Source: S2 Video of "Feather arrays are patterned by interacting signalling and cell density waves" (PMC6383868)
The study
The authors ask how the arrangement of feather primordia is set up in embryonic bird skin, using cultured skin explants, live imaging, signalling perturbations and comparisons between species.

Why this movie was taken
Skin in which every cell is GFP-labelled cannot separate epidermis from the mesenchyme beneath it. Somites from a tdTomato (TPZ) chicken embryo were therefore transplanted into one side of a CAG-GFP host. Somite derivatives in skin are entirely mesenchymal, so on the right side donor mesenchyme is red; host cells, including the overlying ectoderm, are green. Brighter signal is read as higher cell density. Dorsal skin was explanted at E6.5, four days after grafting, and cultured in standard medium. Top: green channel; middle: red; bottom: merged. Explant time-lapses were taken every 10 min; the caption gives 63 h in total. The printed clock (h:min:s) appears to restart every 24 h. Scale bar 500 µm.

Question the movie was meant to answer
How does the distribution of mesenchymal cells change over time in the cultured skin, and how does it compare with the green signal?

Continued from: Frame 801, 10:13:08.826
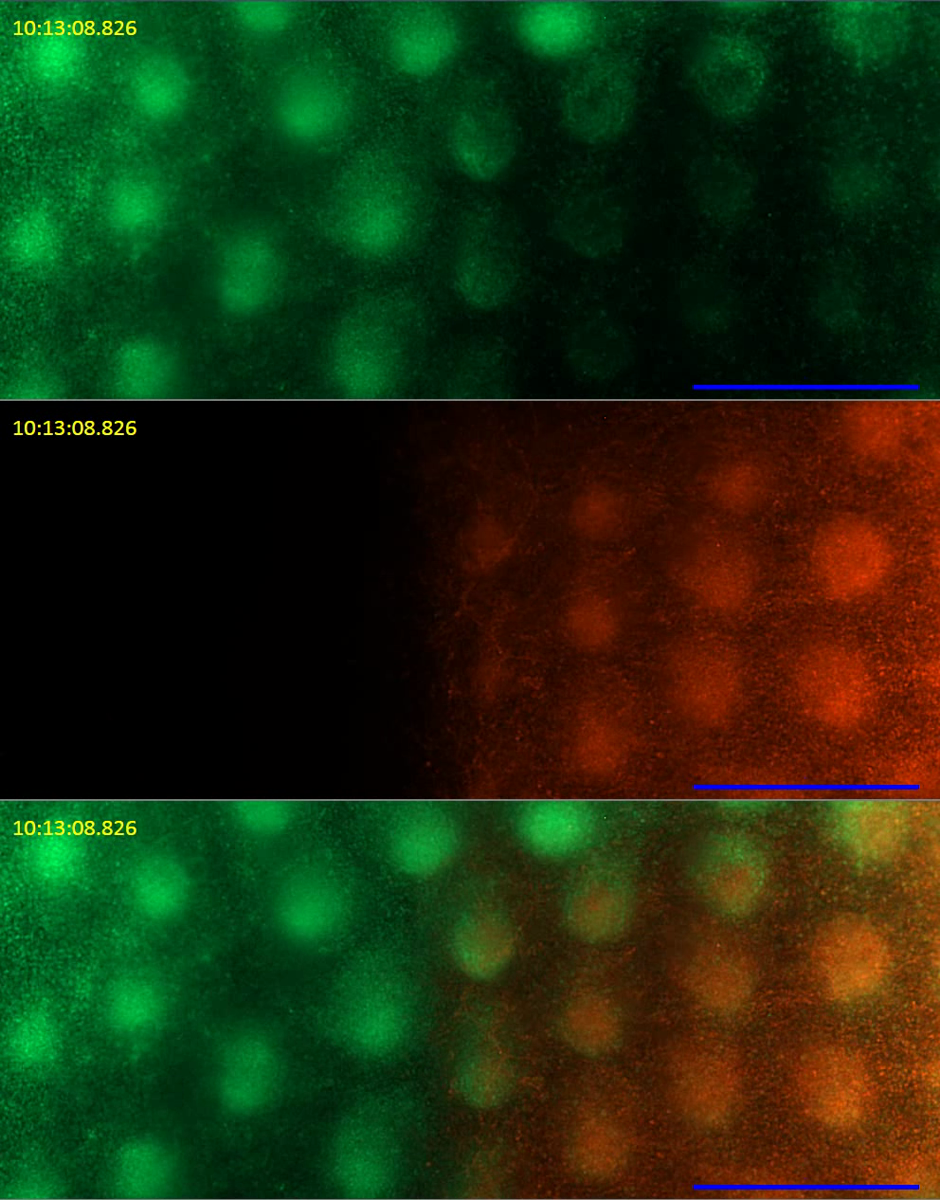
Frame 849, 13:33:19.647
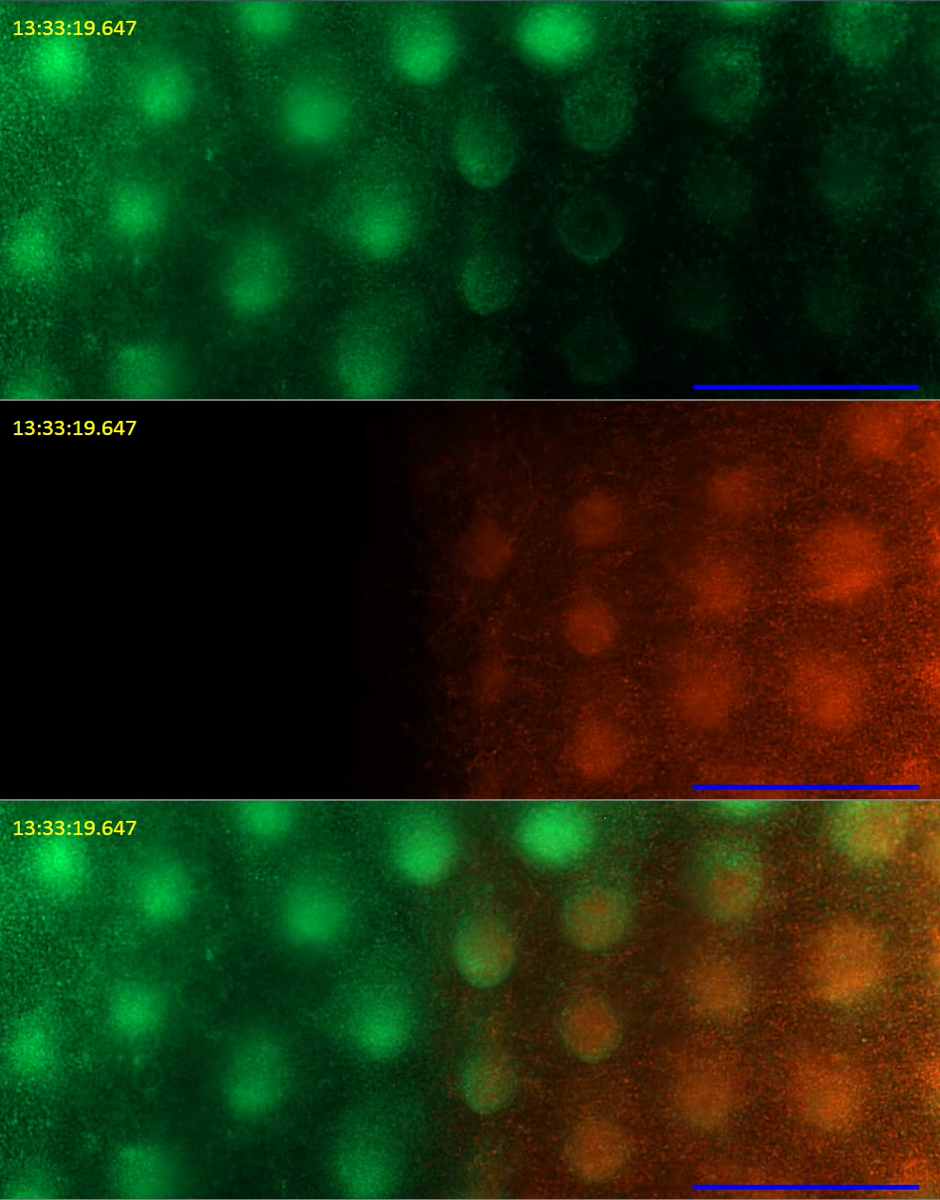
The skin is no longer adding primordia in view; its inner ones are taking on the layered form of feather buds. In the donor second row, the middle tdTomato core becomes rounder and sharper-edged, and from about 12:23 a thin, nearly closed GFP rim surrounds it, about a quarter brighter than the GFP over the core. A continuous host layer around a donor core is what a domed bud cut across would show, with epidermis enclosing dermal mesenchyme, so I favour epidermal wrapping more strongly, though a shell of host mesenchyme remains possible.

The border primordia also gain crisper, oval outlines, with GFP strongest toward the same end of the row. This probably reflects a shared tilt as buds rise.

Fourth-row donor condensations soften at their edges, without a consistent loss of brightness, while the second-row cores sharpen, so a general change of tdTomato illumination cannot explain both. The outer buds are perhaps starting to dome, but a shift in focal depth would look similar. Spacing holds apart from about 10–15 µm of shared drift along the rows, arguing against dispersal.

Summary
Feather patterning here proceeds row by row, as mesenchyme gathers from a continuous sheet into spaced condensations. The 24 h clock restarts, so I give days. On day 1 host GFP becomes scalloped along the graft border, the probable midline, by 13:20. Donor tdTomato sharpens there in step, with spots distinct by 18:51. A second row starts on the donor side between about 17:30 and 18:51, and host skin follows by 02:41 on day 2. Third rows form by 10:01, when one outer donor patch of the fourth row is already visible. A fourth host row begins at the edge of view by 11:41 and spreads from about 14:20. The fourth donor row separates from about 15:12 to 17:52, and host spots compact by 00:12 on day 3. A fifth host row starts between 00:12 and 02:42 and fills in by 10:13. Newer rows tend to pass from a raised band to broad patches to compact spots, while density falls between them. This suits a spreading competence signal coupled to local attraction. In chick, EDA expression spreads outward from the midline and induces FGF20 (PMC6448946), but neither is visible here. By 13:33 on day 3 the inner primordia look like doming buds, with GFP rims around donor tdTomato cores.

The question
Mesenchymal cells change from a continuous sheet (day 1, 01:10) to periodic condensations separated by depleted gaps (day 2, 10:01 and 19:02), and the movie shows this clearly. At the border the periodic GFP and tdTomato contrasts rise together, within about an hour of each other (day 1, 13:20–21:21), and later rows form similarly on both sides. Local GFP spots on the host side therefore probably report mainly mesenchymal aggregation. Two limits apply. Overall GFP is not a density gauge: host GFP between primordia more than doubles from 08:10 to 21:21 on day 1 while mean tdTomato is flat, and early lateral GFP rises over donor skin without tdTomato (from about 08:00). Faint GFP spots over donor condensations match them in place and time, but bleed-through and stray host cells prevent a sound timing of epidermis against mesenchyme.

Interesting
1. Border primordia are built from both populations, yet tdTomato stays offset toward the donor side (day 1, 21:21 to day 3). Cells may be recruited from nearby and mix little afterwards. I am fairly sure of the offset and less sure about mixing, because host epidermis overlaps it. Sparse nuclear labelling and confocal tracking would test this.

2. Late border and second-row host primordia share GFP strongest toward the same end of the row, beside rims around donor cores (day 3, 10:13–13:33). This could mean coordinated bud tilt, with epidermis enclosing mesenchyme. An ungrafted all-GFP explant from the study also ends with buds brighter at a shared end, so the graft is not the cause, but lighting or focus could still mimic tilt. Confidence is moderate for rims and low for tilt. Optical sections with an epidermal marker and polarity-pathway inhibition would test it.

3. Young outer primordia shift about 75–100 µm laterally, while neighbours move about 20 µm or less (day 2, 11:41–19:02). Spacing may be adjusted after condensations form, by uneven recruitment or tissue stretching. I am fairly sure of the shift and unsure of its cause. Tracking cells against matrix-bound beads, with and without myosin inhibition, could separate these.

